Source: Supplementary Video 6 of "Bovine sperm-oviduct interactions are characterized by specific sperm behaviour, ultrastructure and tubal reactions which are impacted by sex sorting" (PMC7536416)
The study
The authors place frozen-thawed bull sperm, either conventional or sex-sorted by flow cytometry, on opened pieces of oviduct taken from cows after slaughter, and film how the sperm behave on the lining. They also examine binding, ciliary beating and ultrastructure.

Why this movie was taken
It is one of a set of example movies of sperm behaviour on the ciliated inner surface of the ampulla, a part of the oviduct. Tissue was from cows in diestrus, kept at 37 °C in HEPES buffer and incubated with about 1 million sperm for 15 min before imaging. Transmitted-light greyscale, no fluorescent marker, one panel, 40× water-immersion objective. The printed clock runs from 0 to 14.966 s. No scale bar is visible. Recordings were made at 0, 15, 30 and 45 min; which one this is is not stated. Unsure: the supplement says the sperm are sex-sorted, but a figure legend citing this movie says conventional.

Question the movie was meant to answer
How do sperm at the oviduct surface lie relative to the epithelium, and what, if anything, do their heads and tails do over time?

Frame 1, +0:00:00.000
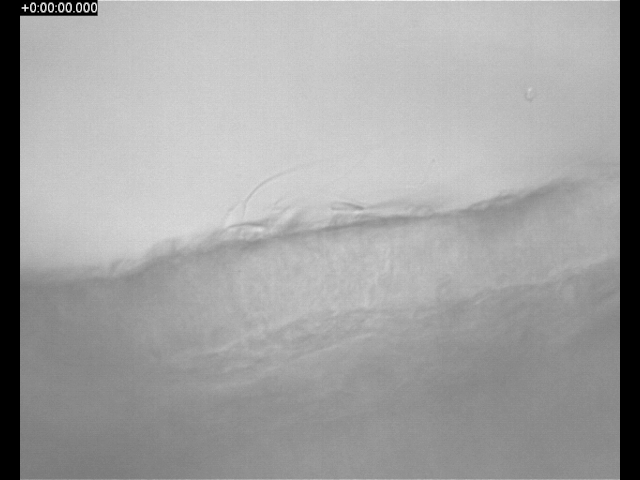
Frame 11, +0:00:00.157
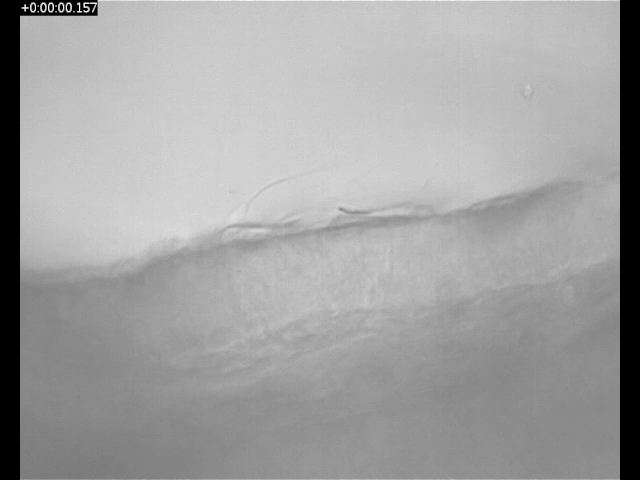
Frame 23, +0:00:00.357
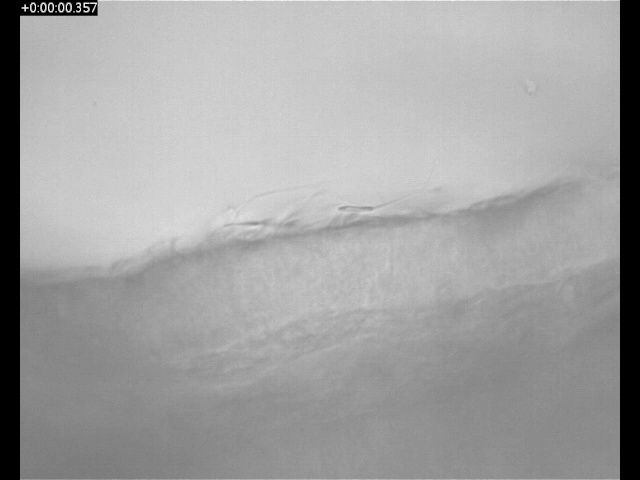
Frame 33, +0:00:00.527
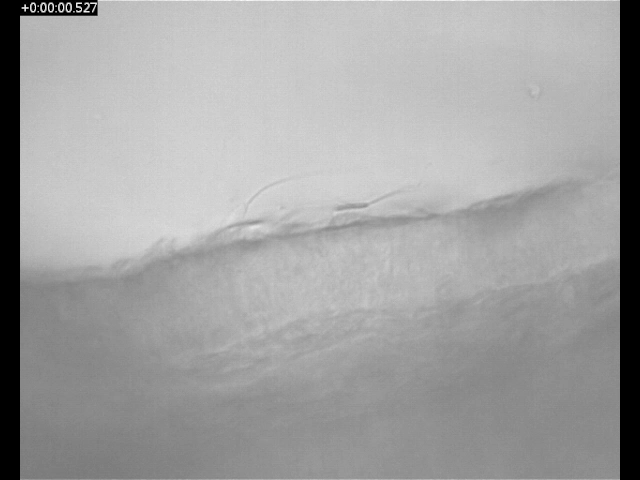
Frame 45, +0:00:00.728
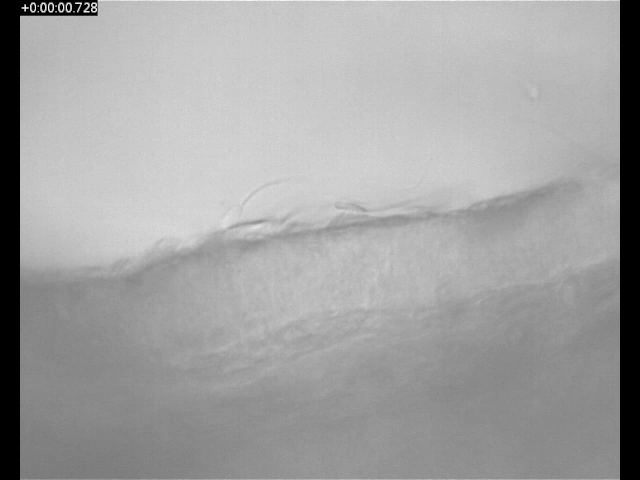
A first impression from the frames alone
The tethered head follows a one-way loop, not simple back-and-forth rocking. Seen: in the cycles followed, the poses always come in the same order: rear and tail raised into the lumen, pale broad face, rear down toward the cells, level dark or thick outlined profile, rear raised again (e.g. 2.86-3.33 s, 7.70-8.43 s, 10.27-11.00 s, 14.24-14.97 s). The rear falls through the broad face and rises through a darker, slimmer or thick-bar profile. About half a cycle after the broad face, the head is often a thick outlined bar (7.667, 10.667 s), possibly a partial view of the other side. Inference: in one-degree-of-freedom rocking the fall and the rise would look alike. Different poses on the two limbs imply a directed loop, such as conical precession about the tether or coupled pitch and roll with a phase lag. This revises my note 10, which favoured rocking or a half-turn. A fixed sense of rotation could come from the chirality of the flagellar beat, or from the effective and recovery strokes of cilia beneath.

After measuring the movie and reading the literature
Tethered bull sperm head cycles in one direction
One bull sperm stuck by its head to cow oviduct lining, which the paper uses as its example of an immotile sperm, swings about 1.4 times a second through a repeating one-way cycle of poses: it goes down showing a pale broad face and comes up as a dark narrow bar.

The tests that would settle the cause (stopped sperm motors, several focal planes, many sperm) cannot be run on these files. What follows concerns one sperm.

A sperm fixed by its head can rock like a hinge or go round a loop. If it rocks, images on the way down and up match at equal height; if it loops, they do not. The farther sperm loops. It repeats at 1.36 Hz for 20 cycles with a period spread of about 3%. As the rear drops, the head shows a pale, broad outline; at the bottom it is a thin dark line; as the rear lifts it is a narrow outline, then a thick dark bar. The pale wide face appears on the fall in 19 of 20 cycles and on the rise in none. Matching each head image to the most similar one in other cycles finds the same limb 93-95% of the time, against 45% for a synthetic rocking movie and at most 58% in 40 random regions. The loop keeps its sense in 19-20 of 21 cycles. A cruder darkness measure separates the limbs in only 13 of 20. The observation holds; simple rocking is rejected.

The kind of loop is open. The missing second wide face favours pitching with an incomplete roll; circling in depth also fits, and one focal plane cannot decide, as shown for human sperm. Head and tail base swing nearly rigidly, with no resolved travelling bend, so an active beat is not shown. Nearby cilia and the paper's ciliary rates of about 8-21 Hz are much faster, making ordinary ciliary strokes an unlikely driver; a slow tuft is not excluded. One abortive roll per slow beat, as described in mouse sperm, is my preferred reading, by inference. Chirality is untested.

Elsewhere, one agile sperm in Movie 3 gives a clear one-way score (93%); a lagging sperm in Movie 4 falls to 67% under the stricter test, and Movies 5 and 7 show nothing. Live flagellar motion is expected to be one-way, so this is ordinary in kind.

The paper reports rotation in other sperm, but circles this cell in Fig 1e as immotile, lacking tail movement. Its tail base sweeps roughly 6 µm per cycle (scale approximate). Either the category tolerates passive swinging or the label is imprecise. That mismatch is the most useful point; rolling and spinning of tethered sperm are already known.

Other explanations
1. Full conical precession or continuous 360-degree roll, about 28%. For: pale and dark faces half a cycle apart are what a rear end circling through depth could give; contrast inversion accompanies head rotation in PMC10729817. Against: the pale wide face appears on the rise in 0/20 cycles, though its reverse may look different; that paper shows one focal plane cannot settle direction.
2. Cilia carry a passive sperm, about 17%. For: the head sits on a ciliary tuft, the paper calls the cell immotile, and the swing is rod-like. One tuft patch follows the phase (43% of variance; may be the head's halo), the tuft apex does not (9%). Against: 1.36 Hz is far below local and published ciliary rates, so one exceptionally slow tuft is needed.
3. One-degree-of-freedom rocking, below 3%. For: rear height alone looks sinusoidal, and summed darkness separates the limbs in only 13/20 cycles. Against: checks.
4. Artefact (focus drift, blur, aliasing, repeats), below 3%. Forty random regions do not reach 60%; the faster limb is the sharper one, opposite to blur; aliasing would need a beat near 29, 31 or 59 Hz, above the published range; no duplicates.

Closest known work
Nearest: PMC4354980 (opened, passages): mouse sperm; each flagellar beat gives a productive or an abortive roll with an optical signal, and tethered sperm spin about their attachment. Same: roll attempt and relaxation once per beat, tethering. Differs: mouse, glass chamber, no ciliated tissue, and tethering at the head base. Left as new: one quantified one-way pose cycle in one bull sperm bound to oviduct, in a cell labelled immotile.
PMC10729817 (opened, passages): human sperm heads rotate counterclockwise with contrast inversion; one focal plane cannot give direction. Differs: free-swimming, multi-plane.
PMC5680276 (opened, passages): tethered human sperm rotate about the tether at 0-0.5 Hz while beating at about 20 Hz. Differs: planar, rolling prevented.
PMC7536416 (source, opened): 360-degree rotation in other cells.
PMC6023239 (abstract only): alternating roll direction with depth excursions in mouse sperm.

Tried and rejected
Summed darkness and ridge-based pitch: direction agrees but noisy; pitch unreliable. Ridge-separation width: picked up the tuft, discarded. Unbalanced nearest-neighbour test: empty lumen scored 71%, replaced by a balanced one with a synthetic reciprocal control and 40 random regions. Near sperm head: too fast (11.5 Hz) at 30 frames per s; its 62% is not interpreted. Movie 4's first score (81%) did not hold up when nearby times were excluded (67%). 3D plate model not fitted: depth and true width are not separable in one focal plane.

